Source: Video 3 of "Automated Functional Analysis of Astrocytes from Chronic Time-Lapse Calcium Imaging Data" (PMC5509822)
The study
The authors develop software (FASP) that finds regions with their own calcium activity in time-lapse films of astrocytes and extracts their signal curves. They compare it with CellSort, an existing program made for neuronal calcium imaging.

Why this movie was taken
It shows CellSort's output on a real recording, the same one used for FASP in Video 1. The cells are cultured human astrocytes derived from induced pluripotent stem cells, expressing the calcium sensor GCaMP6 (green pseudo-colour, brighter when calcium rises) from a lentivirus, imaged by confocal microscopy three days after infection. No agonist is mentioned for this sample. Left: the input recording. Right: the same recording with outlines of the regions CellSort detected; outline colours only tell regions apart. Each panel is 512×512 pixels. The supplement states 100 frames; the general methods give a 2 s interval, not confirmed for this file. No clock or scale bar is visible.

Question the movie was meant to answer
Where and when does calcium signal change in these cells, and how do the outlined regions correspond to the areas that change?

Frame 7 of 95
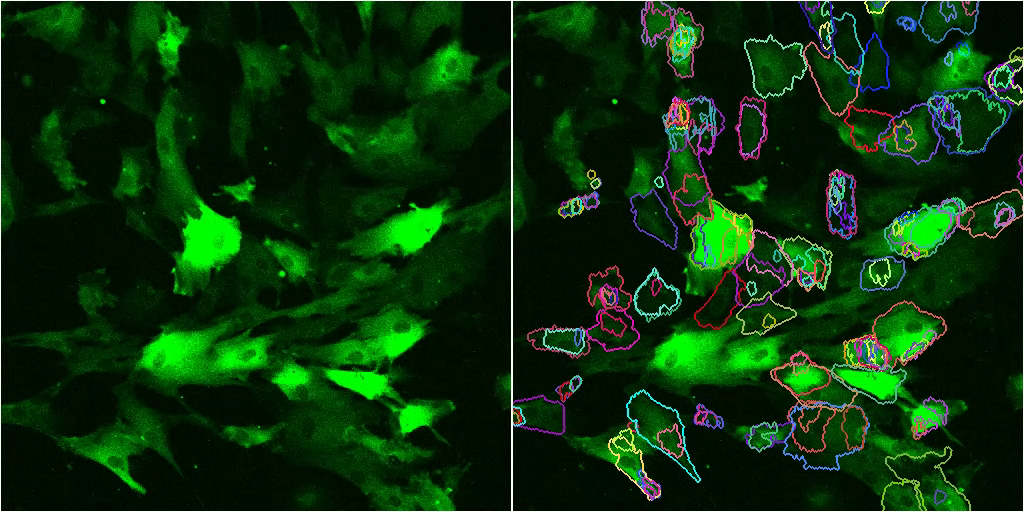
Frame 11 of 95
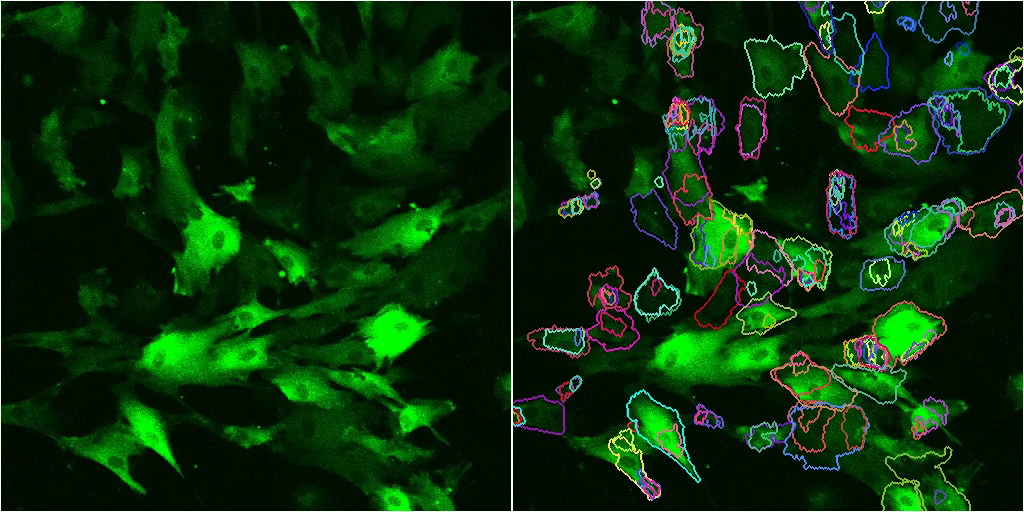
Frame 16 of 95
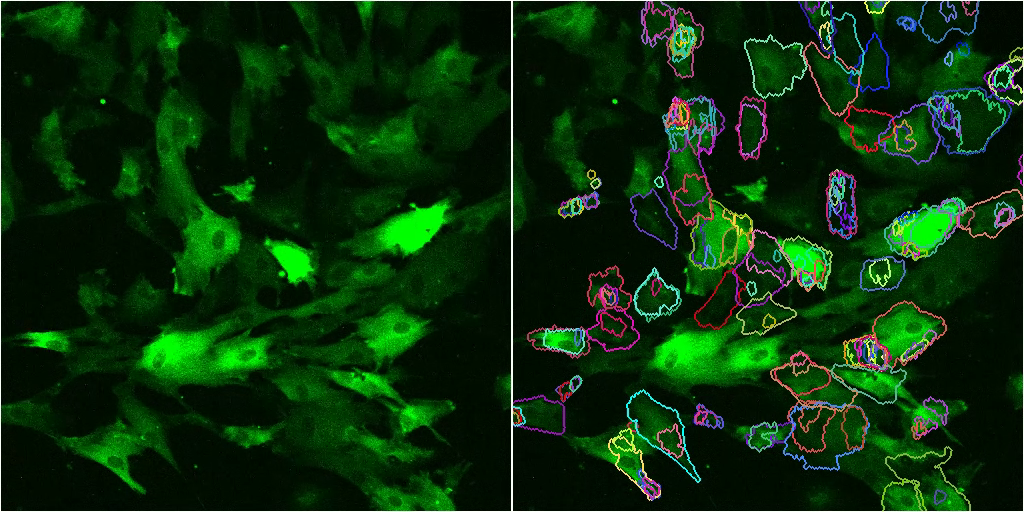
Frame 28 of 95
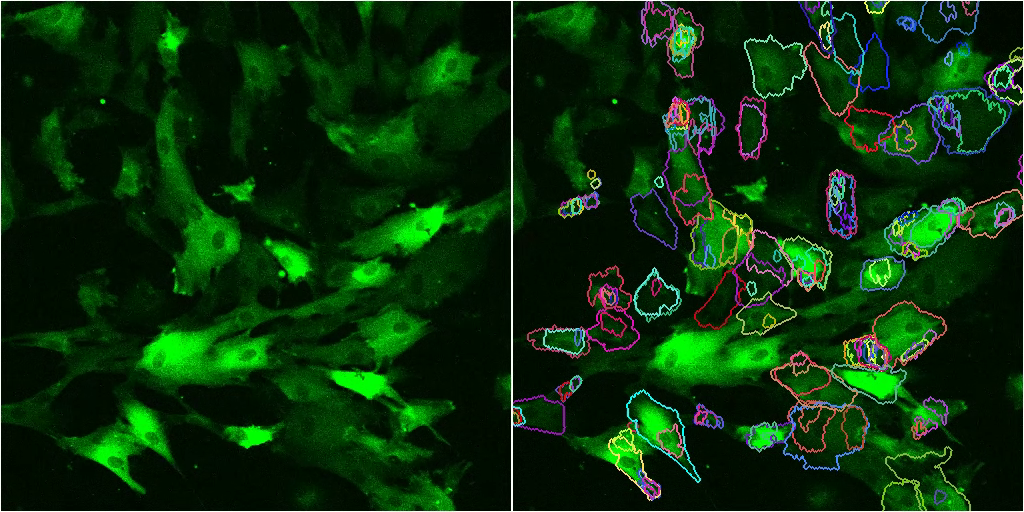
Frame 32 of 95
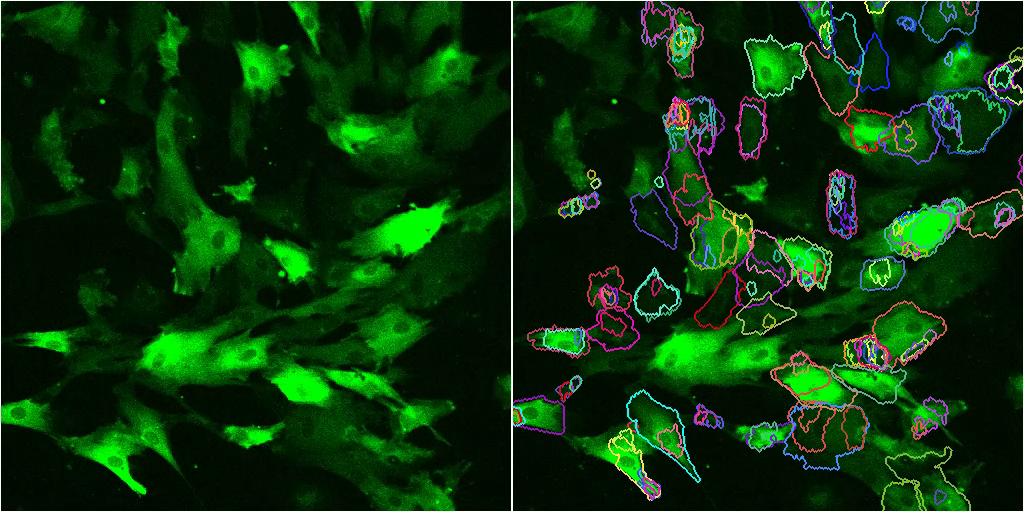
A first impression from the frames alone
A spontaneous astrocyte oscillator with almost clock-like intervals. Seen: nine ignitions are spaced about 11 frames apart with jitter of only about one frame, and the cell falls well back between them. Known: in other work, spontaneous IP3-receptor calcium spikes in astrocytes and other cells are often irregular, because random channel openings start each spike. Inference: this cell may be driven by a deterministic cycle (IP3 oscillation, or a large receptor cluster that always fires once the store refills) rather than by rare random openings. Nearby cells such as the central one fire far more sparsely, so the same culture may hold both regimes.

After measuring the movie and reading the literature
One of several regular calcium-pulsing astrocytes
One human astrocyte really does flash with calcium about every 22 seconds with under 3% timing spread, but it is one of five similarly regular cells among ten fast ones measured, and such pacemaker-like flashing is already published; its cause was not tested.

What was not tested comes first. There is no second human recording, drug, IP3 or ER-calcium signal or voltage record, so the cause of the rhythm is inferred.

What is seen holds. One triangular astrocyte lights up fully nine times, returns to rest between events, and repeats every 11.13 frames with an SD of 0.31 frames (CV 0.027 over eight intervals; 0.026 with a second detector). Figure 6C plots a neighbour from this field whose timing fits 2 s per frame, giving a period of about 22 s. All nine events start at the same edge, without a preceding ramp. Peaks are clipped in the display, but half-rise timing hardly depends on threshold.

The rhythm is not a frame artefact: cells in the same frames keep different periods, and their lags drift. The left neighbour follows the target by 2.4 to 6 frames; its lag drifts at first but stays near 6 for the last four events, so weak coupling is not excluded.

The cell is not exceptional. Of ten boxes with six or more events, five have CV at or below 0.055, and a spindle cell at lower left is more regular (0.016). Three of the ten exceed 0.12, two of them possibly mixed or poorly detected.

The reader contrasts this cell with sparse ones. The named central cell has one interval and shows nothing. Among eight slow cells with three or four events, three are irregular (CV 0.46-0.80) and five are not (0.17 or less), on two or three intervals each. Both behaviours exist in the dish, but rate alone does not separate them. My first count omitted two irregular cells; this one replaces it.

Poisson-like firing is excluded for the target: none of 200,000 simulations with dead time 0 or 5 frames was so regular. A long recovery followed by a short wait fits. That does not decide between a deterministic cycle and random openings: a stochastic model of spontaneous astrocyte spiking gives fast, regular trains when cells refire as soon as they recover, about 20 s (PMC2917103). The phrase 'rather than random openings' is therefore not supported.

Videos 4-7 (rat) contain no comparable tile, by a test that finds 218 in the main movie; they differ in species and treatment. Video 1 is the same recording.

The source paper shows the field and repeated firing but does not analyse regularity. Regular spontaneous 'pacemaker' oscillations in human stem-cell-derived astrocytes were reported in 2012 (PMC3342170). The finding is real and known in kind.

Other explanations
1. Acquisition, frame-repeat, codec or perfusion rhythm: below 2%. Cells in the same frames keep different periods (9.2 to 13.6 frames), and lags behind the target drift through a cycle (spindle 4.0, 1.7, 0.0, 9.8 ... 0.9).
2. Driven by a neighbour: about 5%. The left neighbour follows by 2.4, 2.7, 3.2, 4.4, 5.5, 6.0, 5.9, 5.6 frames. The drift speaks against locking, but the last four lags are steady near 6 (5.5-6.0), so weak or late coupling is not excluded. No uncoupling test exists.
3. Deterministic IP3/Ca2+ limit cycle: about 35% within the leading explanation. Fits the low CV; untested.
4. Stochastic nucleation with high open probability (coherence resonance): about 50% within it. Fits a 22 s period near a reported 20 s recovery, from mouse cells at about 20 degrees C. Whether it can reach a CV as low as 0.03 was not checked.
5. Store-operated or voltage pacemaking: about 15% within it. Untested.
6. Poisson-like chance regularity: excluded for this cell (0 of 200,000).
7. Light- or GCaMP-induced activity: not testable; near-silent rat cultures are a weak comparison.

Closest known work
Nearest: PMC3342170 (opened). Human NT2 stem-cell-derived astrocytes often show spontaneous regular 'pacemaker' calcium oscillations, shown by autocorrelation. Same: human stem-cell-derived astrocytes, no stimulus, regular. Differs: Fluo-4, 5 s frames, mean interval 93 s over 108 astrocytes, no per-cell CV in the passages read. What is left as new: only the numbers (faster period, per-cell CV, iPSC line). It cites Parri and Crunelli 2001, pacemaker oscillations in thalamic astrocytes in situ (not opened).
PMC2917103 (opened): spontaneous spiking in cultured mouse astrocytes, from rare and irregular to fast and regular; SD rises with mean interval (slope about 1, offset about 20 s); regular spiking attributed to array-enhanced coherence resonance. It covers the reader's regime contrast too.
PMC10754692 (opened): stochastic model with nearly deterministic mean-driven and excitable regimes; stimulated HEK cells.
Seen only in search results: PMC3893197, PMC9364045, PMC12373179.

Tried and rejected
First initiation map jumped site after event 5 because it included the left neighbour; restricting it to pixels correlated above 0.9 with the target gave one site in 9 of 9 events. Trace clustering split propagating cells, so hand-placed boxes were used. The slow-cell simulation in a check omitted two irregular cells (x246 y283, and R, whose first event began above the detector's threshold); a check adds them and supersedes it. The fit of SD on mean interval (slope 0.33, r 0.64) is not used: few intervals and irregular or mixed boxes drive it. Figure 1C's 3 s series was compared by eye with a check intervals and no match found.

